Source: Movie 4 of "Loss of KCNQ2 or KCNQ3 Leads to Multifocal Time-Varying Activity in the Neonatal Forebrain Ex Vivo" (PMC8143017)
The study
The authors use wide-field calcium imaging of acute horizontal brain slices (300 µm) from mouse pups aged P4–P7 to ask how removing Kcnq2 from forebrain excitatory neurons, or removing Kcnq3 from all cells, affects network activity.

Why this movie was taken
It is the representative recording for the constitutive Kcnq3 knock-out. Emx1-cre drives the calcium sensor GCaMP5g in forebrain excitatory neurons; brighter grey means higher calcium. The mice also express td-Tomato, used to check where Cre is active. The slice is in warm, flowing solution, most likely with 8 mM potassium to raise excitability, as in the matching figure; the caption does not state this. No synaptic blockers are mentioned. Single panel, no labels or clock. Recordings in the study were 300 s at 20 frames/s, about 6 µm per pixel; the movie plays at 5× speed. The exact time span of this clip is not given.

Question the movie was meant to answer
In a forebrain slice lacking Kcnq3, does calcium signal change over time, and if so where, how often, and does it stay local or spread?

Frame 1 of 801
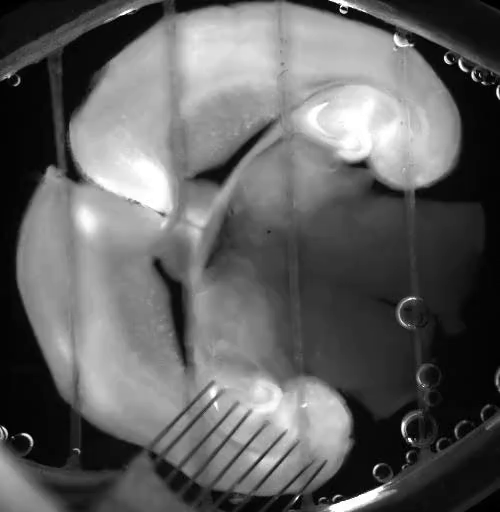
This is a horizontal forebrain slice from a mouse pup, with both hemispheres present: neocortex forms the outer rim, a hippocampus lies toward the back of each hemisphere, and striatum lies deep to the frontal cortex. Emx1-cre confines GCaMP5g largely to cortical and hippocampal excitatory neurons, which fits the dim striatum, thalamus and midbrain. When these neurons fire, calcium enters mainly through voltage-gated channels and, during synaptic drive, NMDA receptors, so brightening reports the pooled activity of many cells.

KCNQ2 and KCNQ3 subunits normally assemble into channels carrying the M-current, a slow potassium current that opens near threshold and restrains repetitive firing. Without KCNQ3, KCNQ2 homomers can remain but usually carry less current. Raised potassium, if used here, would depolarize the neurons further. With synapses apparently unblocked, the experiment tests whether excitation stays local or recruits neighbouring circuits.

The network may already be active. The medial frontal cortex of one hemisphere is intensely bright up to the midline, and a compact patch glows in the opposite frontal cortex; both are probably local population calcium events. Both hippocampi are bright too, but dense cell packing and high sensor expression could explain that. A single frame cannot separate activity from resting fluorescence.

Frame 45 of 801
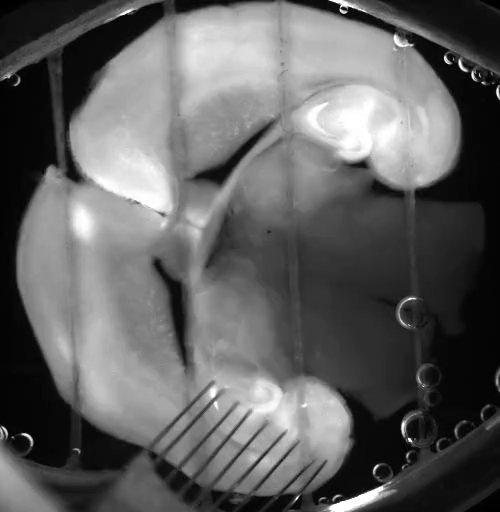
The medial frontal cortex is coming down from a population calcium event that was already under way when the clip began. Its signal holds until about frame 15, then falls along the midline with no second rise, so at least part of that brightness was activity rather than resting sensor. Firing is probably waning there while membrane pumps, sodium-calcium exchange and uptake into the ER clear calcium. Synaptic depression, calcium-activated potassium currents or remaining KCNQ2 channels could end such a burst.

Other circuits are active too. Near frame 21 neurons in the posterior temporal-entorhinal cortex of the same hemisphere, just outside the hippocampus, fire a brief, modest burst, concentrated near the lateral neocortex and gone within about six frames. In the opposite posterior cortex, between the tines of the device, a small bright focus rises twice (near frames 10 and 28) while declining overall.

The opposite frontal focus, in deep cortical layers, does not decline in step: it strengthens slightly and lengthens, yet remains compact. These separate time courses argue against one shared bilateral event. Both hippocampi hold nearly constant, favouring high baseline fluorescence there.

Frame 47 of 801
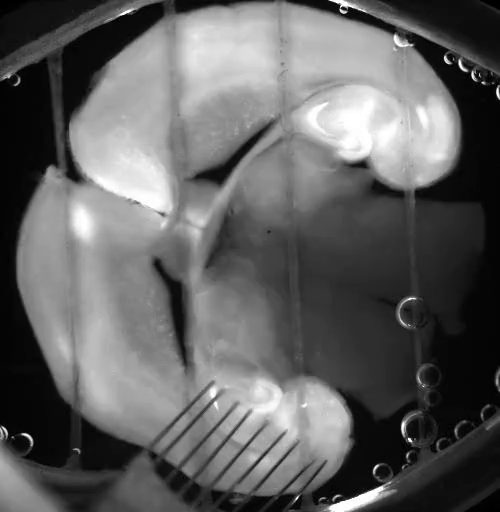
The posterior temporal-entorhinal cortex ignites again: its excitatory neurons fire a second population burst, larger than the one near frame 21. A narrow deep-layer strip and a broader superficial band, already about a quarter of the way up at frame 45, reach their peak two frames later (under a second if the clip spans no more than 300 s), extending around the curve toward the entorhinal end. The earlier burst stayed mainly near the lateral neocortex, so recruitment varies between bursts. Between the bands lies a dimmer lamina, so the signal follows cortical layers, reflecting stronger recruitment or denser sensor there. Neither band clearly leads.

Such a fast, wide onset suggests synchronous firing through recurrent glutamatergic synapses, probably with NMDA receptors; weaker M-current could make recruitment easier. The event ends fairly sharply toward the lateral neocortex, and the fading focus in the opposite posterior cortex does not rise with it. The adjacent hippocampus shows no clear rise, though its saturated parts could hide one. The frontal foci barely change, so this looks like a separate regional event rather than a wave arriving from them.

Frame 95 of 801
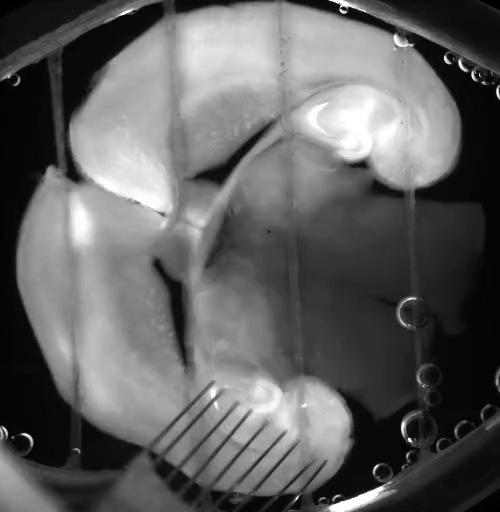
A new region joins: near frame 77 neurons in the lateral neocortex of the hemisphere with the bright midline fire a brief population burst. It starts at the frontal end of the active stretch, fills a long superficial band with weaker deep signal by frames 79–81, and lasts longest at the posterior end, fading by about frame 91. Excitation therefore sweeps along this cortex within a few frames (at most about 2 s if the clip spans no more than 300 s), as expected for synaptic recruitment, then stops. It does not trigger the posterior temporal-entorhinal cortex.

That posterior population ended its own burst earlier: within eight frames of the peak both bands have lost most of their extra brightness, and they stay quiet to frame 95. Synaptic depression or calcium-activated potassium currents could stop such bursts, and remaining KCNQ2 channels may contribute.

The opposite frontal focus persists and slowly lengthens along the deep layers. This probably reflects sustained or repeated firing with gradual recruitment of neighbours, perhaps helped by local potassium build-up; calcium overload in stressed cells is an alternative. The medial frontal cortex keeps declining, more slowly, and the focus in the opposite posterior cortex has lost most of its signal.

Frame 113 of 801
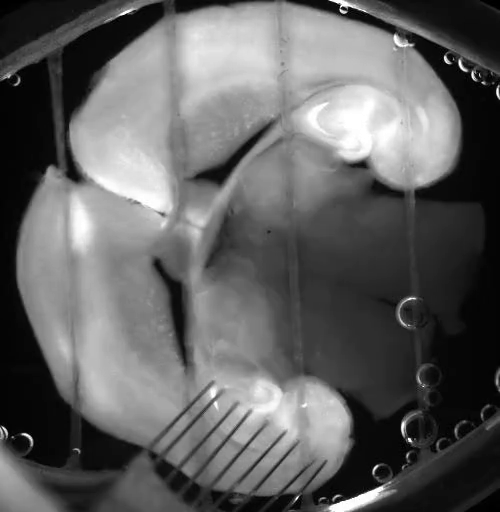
The posterior temporal-entorhinal cortex is firing repeatedly: the same population produces a burst at frames 97–99, falls back within about eight frames, then begins to ignite again at frame 113. The two onsets are about 16 frames apart, roughly 6 s at most if the clip spans no more than 300 s, whereas the previous gap was about 52 frames with no burst between.

The burst near frame 98 is a weak one. It recruits the deep strip and the superficial band near the lateral limit, but much less of the tissue toward the entorhinal end than at frame 47. A partial burst may leave synapses less depressed and activate less calcium-dependent potassium current, which could explain why the network re-fires so soon; weakened M-current may also ease re-ignition, but this movie alone cannot show that. The lateral neocortex that fired near frame 80 stays quiet, as do the adjacent hippocampus and opposite posterior cortex.

The opposite frontal focus keeps its slow course, lengthening slightly along the cortex without pulsing with these bursts, which supports independent local activity.

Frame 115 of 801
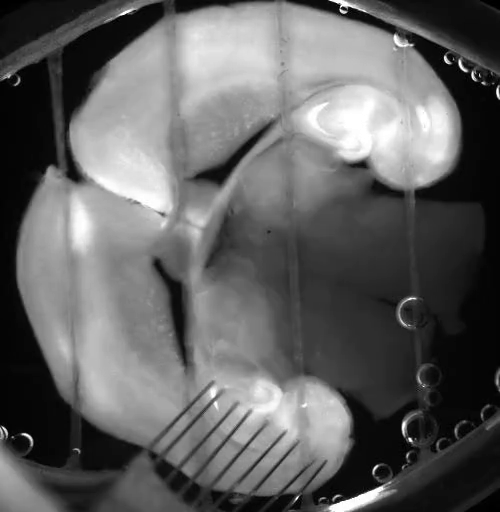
The posterior temporal-entorhinal burst is now in full swing: excitatory neurons that were only starting to fire at frame 113 have been recruited across both bands. At frame 113 the deep strip and the superficial layers had each reached roughly a third to a half of their peak rise, and the entorhinal end about a quarter. Now the strip is near saturation and the superficial band glows along the curve toward the entorhinal end, farther than in any earlier burst.

The slightly later rise at the entorhinal end would fit spread in that direction, although uneven growth of a simultaneous event could look the same; no part of the superficial band nearer the lateral limit clearly leads. Filling the band in two frames, under a second if the clip spans no more than 300 s, fits synaptic recruitment and is much too fast for spreading depolarization, which moves at about 2–9 mm/min in cortex [PMC5602748]. The lateral limit holds, while the hippocampi, opposite posterior cortex and frontal foci show no matching rise.

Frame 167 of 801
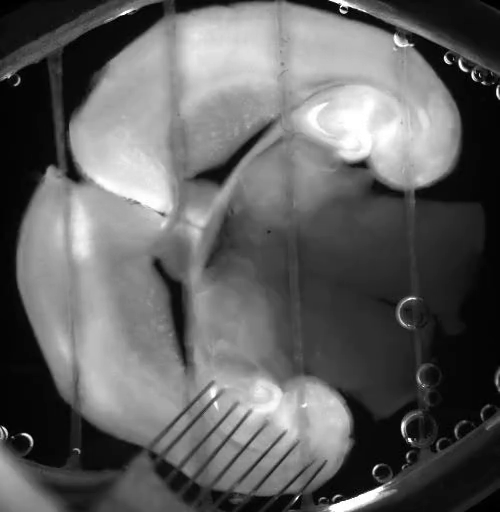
The posterior temporal-entorhinal burst ends again, and after a true pause the next one is just starting. By frame 123, eight frames after near-full recruitment, both bands have lost most of their extra signal, so this population again stopped firing nearly together and cleared its calcium quickly. It then stays quiet for about 40 frames. At frame 167 the deep strip and the superficial layers near the lateral limit rise together, to roughly a quarter or a third of a usual burst, so this is an onset with no clear lead by either layer.

The opposite frontal focus is changing character: its core loses some intensity while the signal reaches a little further along the cortex, away from the frontal pole. A weaker parallel signal accompanies it in more superficial layers. Firing is probably waning where it was strongest while neighbouring neurons become active, a redistribution over many seconds rather than a discrete burst.

The small focus in the opposite posterior cortex has faded out, with no matching re-ignition. The medial frontal cortex and hippocampi hold nearly steady, and no wave links these regions.

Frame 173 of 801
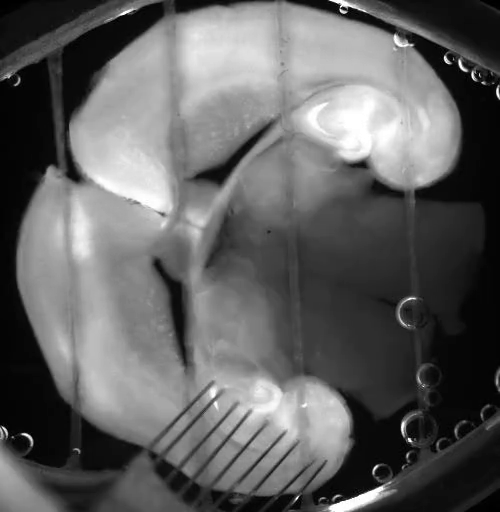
The posterior temporal-entorhinal neurons fire another brief population burst, recruiting both layers almost at once. From the shared onset at frame 167, the deep strip nears saturation and the superficial band peaks beside it by frame 169 (under a second if the clip spans no more than 300 s). Both then fall together: at frame 171 most of the rise remains, and by 173 about a third is left in each layer.

The deep strip appears to hold slightly longer, but only where its signal is close to the top of the recorded range; its unsaturated end fades in step with the superficial band. The movie therefore gives no good evidence that deep neurons fire longer.

The burst is concentrated near the lateral limit and hardly reaches the entorhinal end, unlike at frame 115, so recruitment varies between bursts. It follows the last by about 54 frames. The hippocampi, opposite posterior cortex and frontal foci show no matching rise, so the excitation stays local.

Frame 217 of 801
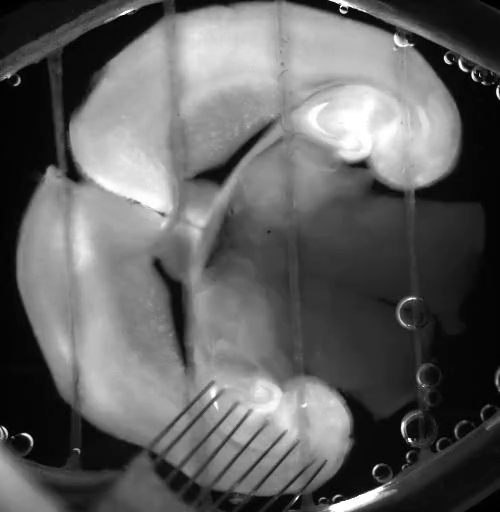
The active zone in the opposite frontal cortex is moving slowly along the cortex, away from the frontal pole. Neurons at the pole-side end lose calcium steadily, while the leading edge keeps advancing and its neurons hold or gain signal, so the focus grows weaker overall but does not fail at its front. Firing probably declines where it was strongest as neighbours are recruited ahead.

This shift is far slower than synaptic recruitment. Its centre moves only tens of micrometres on the stated image scale during this interval, well below the 2–9 mm/min of cortical spreading depolarization [PMC5602748]. Potassium build-up or sustained depolarization could still contribute; calcium alone cannot decide.

Near frame 209 a small group of neurons in the lateral frontal cortex of the other hemisphere fires a brief local burst, peaking at 211 and largely over by 217. It spreads no farther. The posterior temporal-entorhinal cortex stays quiet until about frame 215 and begins a new burst at 217; with a quiet gap between the two sites, nothing shows that one triggers the other. The medial frontal cortex and hippocampi hold nearly steady.

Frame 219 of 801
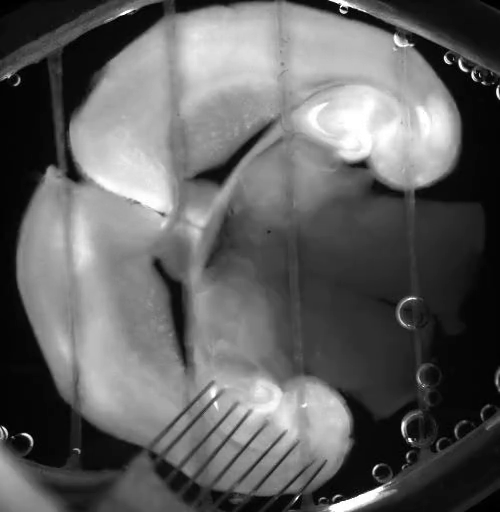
The posterior temporal-entorhinal neurons fire another population burst, again in both layers. Within two frames (under a second if the clip spans no more than 300 s) the deep strip rises from modestly raised to near saturation, and the superficial band brightens beside it. Recruitment is strong near the lateral neocortical limit and fades toward the entorhinal end, which barely responds, as at frame 169. At frame 217 the superficial layers near the lateral limit had already reached a larger share of their peak than those farther along, which modestly supports a start near that border; the burst at 113–115 did not show this order.

Bursts peak near frames 21, 47, 99, 115, 169 and 219. Three of the five intervals are 50–54 frames (at most about 20 s), and two are much shorter, about 26 and 16 frames. The short intervals follow or precede weak bursts, so recovery may depend on how fully the circuit was recruited.

The lateral limit holds again. The hippocampi, opposite posterior cortex and frontal foci do not visibly respond, so excitation remains regional.

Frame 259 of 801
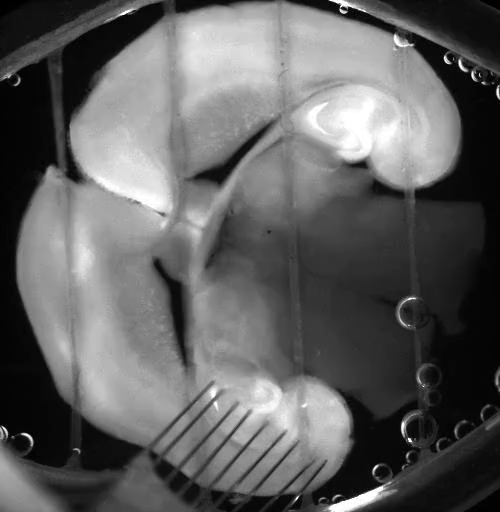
The posterior temporal-entorhinal burst ends with both layers falling together: by frame 225, six frames after the peak, the deep strip and the superficial band each retain less than about a fifth of their rise, and both are at baseline by about 231. The deep strip seems to hold on slightly longer at first only where it is near saturation, so a longer deep-layer discharge is not shown.

The population then stays silent through frame 259, a continuous quiet period of about 28 frames with no hidden burst. This supports a slow recovery process. Lingering synaptic depression or calcium-activated potassium current could hold the network below threshold.

The opposite frontal focus continues its slow travel. Neurons toward the frontal pole keep losing calcium while those ahead of the focus gain it, so the active zone has moved clear of its starting place without falling silent. The medial frontal cortex shows no clear change. The hippocampus beside the bursting cortex shows at most a very faint rise near frame 233, too small to read with confidence, and nothing spreads between regions.

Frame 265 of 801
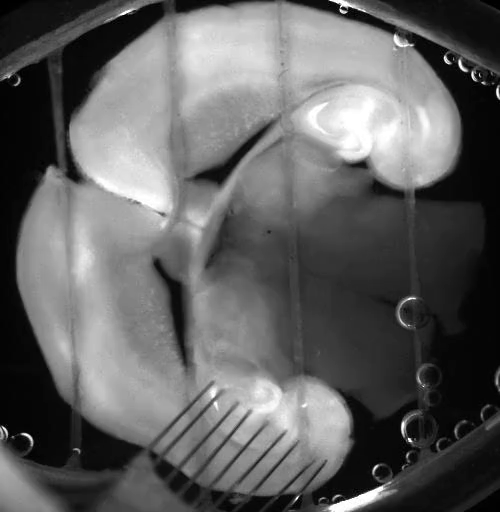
The posterior temporal-entorhinal population fires again, and the pause has broken without visible warning. Both layers are quiet at frame 259. Two frames later (under a second if the clip spans no more than 300 s) the deep strip is at its peak and the superficial band is close to it, reaching full brightness at frame 263. The deep layer may be marginally ahead, but the difference is within what such sparse timing can resolve, as expected if recurrent synapses recruit the whole column quickly.

By frame 265 the superficial layers have lost half their rise and the unsaturated end of the deep strip about a third, so both are already shutting down. The entorhinal end again takes little part.

This burst starts about 42 frames after the last, so the 50–54-frame interval is looser than it looked. Recovery probably sets when re-ignition becomes possible, while chance firing triggers it. The lateral limit holds, and the hippocampi, opposite posterior cortex and frontal regions do not visibly join.

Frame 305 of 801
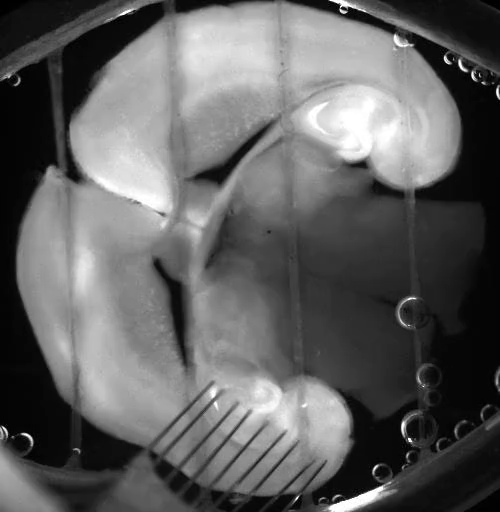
The focus in the hemisphere opposite the bright midline cortex keeps travelling away from the frontal pole. It has neither stopped nor restarted: neurons behind it go on losing calcium while those at its leading edge gain it, so the active zone shifts smoothly along the deep cortical layers at nearly constant strength. Its pace has picked up compared with the first part of the movie. A travelling zone of this kind suggests that active neurons recruit the next stretch and then fall quiet. Local potassium build-up could help recruit the front, and depression, depolarization block or potassium currents could silence the rear; static calcium retention in damaged cells fits less well.

The posterior temporal-entorhinal population, by contrast, is silent. By about frame 273 both layers are near rest and they stay quiet until the end of the interval, about 30 frames without a burst, as expected during recovery. The frontal focus advances through this silence, which again shows that the two circuits run independently. The medial frontal cortex and hippocampi look steady.

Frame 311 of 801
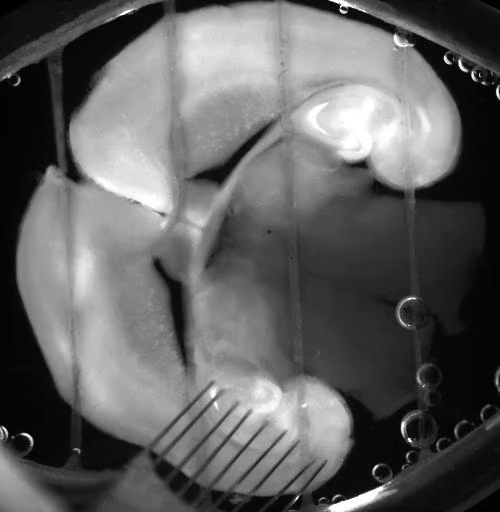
The posterior temporal-entorhinal population fires another synchronous burst after its quiet period. At frame 305 only a trace of superficial signal has appeared near the lateral limit; by frame 307 (under a second if the clip spans no more than 300 s) both the deep strip and the superficial band are at their peak. This fits fast recurrent excitation with no clear lead between layers.

Both layers then fade over several frames: by 309 about a quarter of the superficial rise is gone, and by 311 the superficial band and the unsaturated end of the deep strip each keep about two fifths. Recruitment was again strongest nearer the lateral neocortical limit and weak at the entorhinal end, so the lateral part of the circuit is probably its most excitable, though denser sensor could add to the contrast.

This burst follows the last by about 46 frames. Apart from two early re-ignitions, intervals so far fall between about 42 and 54 frames, which favours a slow recovery process with variable triggering. The hippocampi, opposite posterior cortex and frontal regions show no matching change, so the burst stays regional.

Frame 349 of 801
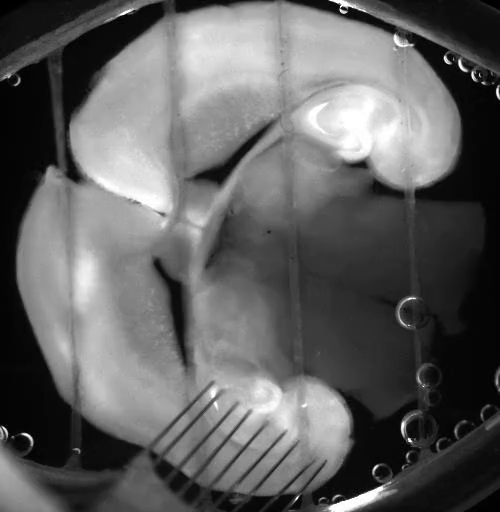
The posterior temporal-entorhinal network is back in its silent phase. By about frame 317 the deep strip has lost the calcium left from the last burst, and both layers stay at rest through frame 349, about 42 frames after that burst (at most some 16 s if the clip spans no more than 300 s). No burst occurs in between. Synapses may still be recovering, or the network may already be excitable and waiting for enough chance firing to trigger it.

The travelling focus in the opposite hemisphere strengthens during this silence and keeps advancing away from the frontal pole. Its centre and leading edge both shift farther along the deep layers, while the tissue near its starting place is now almost dark. It is therefore recruiting fresh neurons ahead as well as firing more strongly within its core; a fixed patch of calcium-loaded cells would not move this way. This rise needs no posterior burst, so the two sites again appear independent. The medial frontal cortex and hippocampi hold steady, and nothing spreads between regions.

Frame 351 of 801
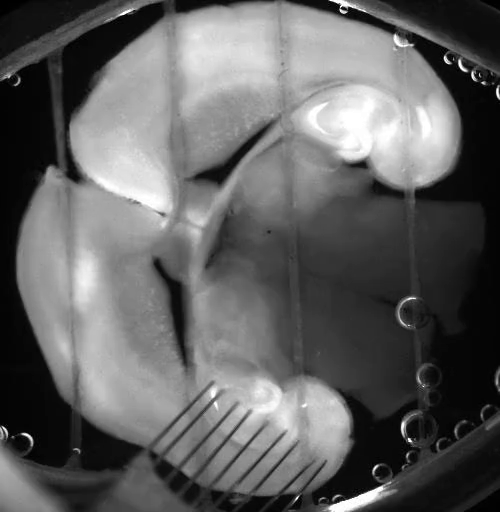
The posterior temporal-entorhinal population has recovered and is igniting again. Both layers were at rest at frame 349. Two frames later (under a second if the clip spans no more than 300 s) the deep strip is near saturation, while the superficial band, bright along the stretch next to the lateral neocortical limit, is strongly raised. Excitatory neurons in both layers are being recruited through recurrent synapses. The entorhinal end brightens only modestly, so this is not yet a burst of the whole curve. The tissue between the layers also brightens, through weaker activity there or light scattered from the bright bands.

This burst follows the last by about 46 frames. The three most recent intervals, 42–46 frames, are a little shorter than the long intervals earlier (50–54), which may mean quicker recovery or rising excitability, but so few bursts could differ by chance.

The abrupt lateral border holds again, and the hippocampi, opposite posterior cortex and both frontal regions show no matching rise, so the burst remains regional.

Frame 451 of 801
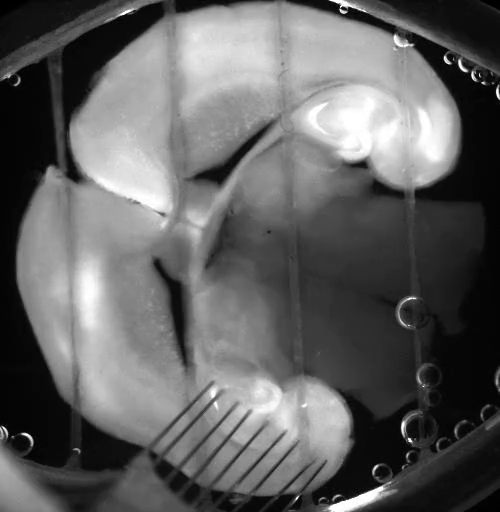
The posterior temporal-entorhinal population changes from isolated bursts to a sustained discharge. After one more separate burst peaking at frame 395, which recruits tissue toward the entorhinal end again, both layers stay quiet to frame 431. The next burst, at 433–435, is larger, and its calcium never returns to rest: the network re-fires at about 445, 449 and then every few frames, so each new burst rides on calcium left by the last. By 451 the deep strip is bright along a longer curve, ending in an intense patch where the two layers nearly merge.

The isolated bursts had come 40–46 frames apart, so whatever enforced recovery has failed. Residual depolarization, raised extracellular potassium or weakening inhibition could let the network re-fire at once; synaptic depression evidently no longer stops it.

The travelling focus in the opposite cortex strengthens and advances farther from the frontal pole, and small ripples begin to appear in its signal, suggesting repeated bursts within it. The lateral limit of the posterior discharge holds. One layer of the adjacent hippocampus brightens very faintly near frame 443, too little to be sure of recruitment; the medial frontal and opposite posterior cortex do not join.

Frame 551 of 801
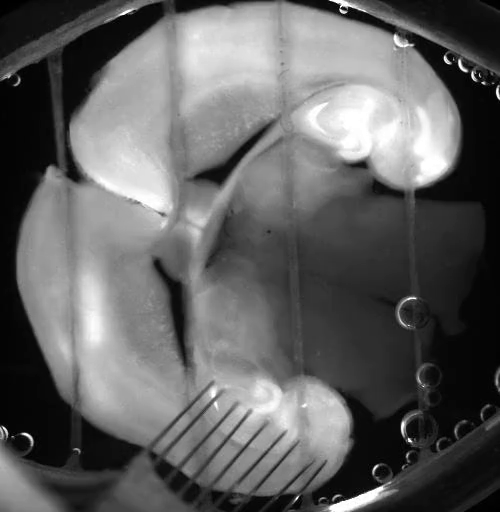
The posterior temporal-entorhinal network is now in a seizure-like discharge built from rapid repeated bursts. Calcium stays high from frame 451 to 551 but ripples throughout, about every 6 frames at first and every 8 frames later (at most about 3 s if the clip spans no more than 300 s), across both layers. Neurons are therefore firing in synchronized volleys faster than their calcium can clear.

Superficial signal is greatest near frame 471, then recedes while the deep strip stays bright. A small spot near the outer edge of the entorhinal end flares at about 509–521 and fades. At 527–535 the zone between that spot and the strip ignites within about eight frames and stays intensely bright. The discharge thus advances by a sudden step, perhaps when local inhibition fails or potassium passes a threshold.

The lateral neocortex of this hemisphere, which last fired near frame 80, fires once more at 515–525, again starting at its frontal end and sweeping backward.

The opposite focus keeps moving from the frontal pole and now pulses about every 16–18 frames, out of step with the posterior rhythm. The hippocampi show no strong recruitment.

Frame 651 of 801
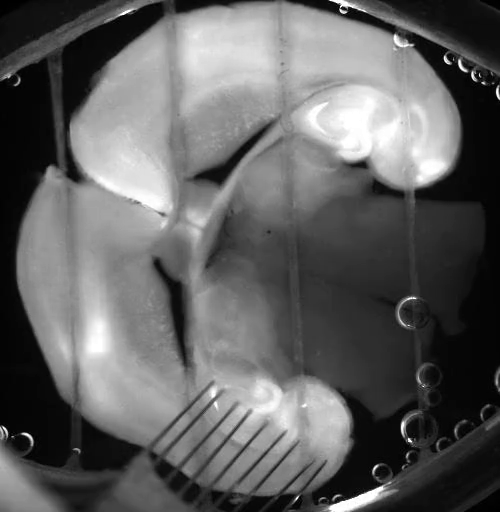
The prolonged posterior discharge is withdrawing toward its newest site while it goes on pulsing. Temporal-entorhinal neurons nearer the lateral neocortex lose signal steadily and the deep strip dims to a faint arc, yet volleys about 8 frames apart, slowing slightly to 8–10, still pass through the region, and the entorhinal zone stays intensely bright. The site recruited last thus outlasts the earlier ones, as expected if neurons behind an advancing discharge become depressed, inactivated by depolarization or refractory. Delayed calcium clearance at the entorhinal end could also contribute.

The opposite travelling focus now behaves as a rhythmic burster that also moves. It flares at about frames 559, 575, 593, 613, 633 and 651–653, some 16–20 frames apart, and between flares it dims without falling silent. Each flare sits a little farther from the frontal pole, so its centre shifts steadily along the deep layers of lateral neocortex. Synchronized volleys within the focus, with gradual recruitment ahead and loss behind, explain this better than calcium retention.

The two rhythms differ, so the sites run independently. The medial frontal and opposite posterior cortex show no clear change, and the hippocampi show no strong event; neither discharge generalizes.

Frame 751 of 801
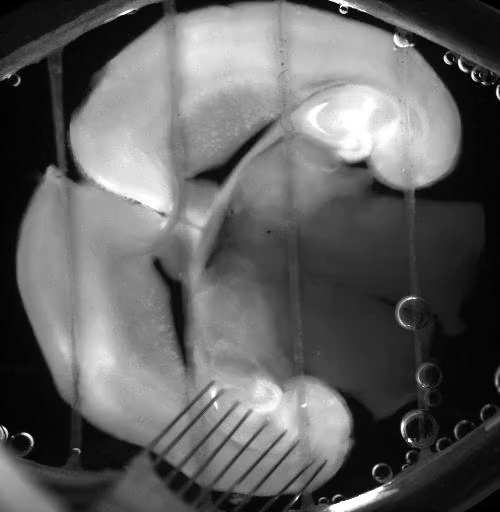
The posterior discharge winds down by slowing. Its volleys spread from about 10 frames apart near frame 655 to 12–16 apart by 743, while the calcium on which they ride decays. The entorhinal zone dips at about 661, flares at 669–673, then collapses by 685, and a small spot at its outer edge pulses again near 693. Progressive slowing of volleys is a common way for seizures to end; potassium currents, sodium-pump hyperpolarization or synaptic depression could each lengthen the recovery after every volley.

As that discharge fades, the adjacent hippocampus fires. At frame 699 a band along one hippocampal layer brightens sharply, with weaker signal in a second patch and near the subicular side, and fades by about 707. Hippocampal neurons can therefore be recruited in this slice, although the trigger is not visible.

The opposite travelling focus keeps bursting strongly at about frames 671, 689, 707, 723 and 743, some 16–20 frames apart, each as a compact patch farther from the frontal pole. Frame 751 falls in a trough between flares, so its diffuse look is not the end of activity. The medial frontal and opposite posterior cortex stay steady.

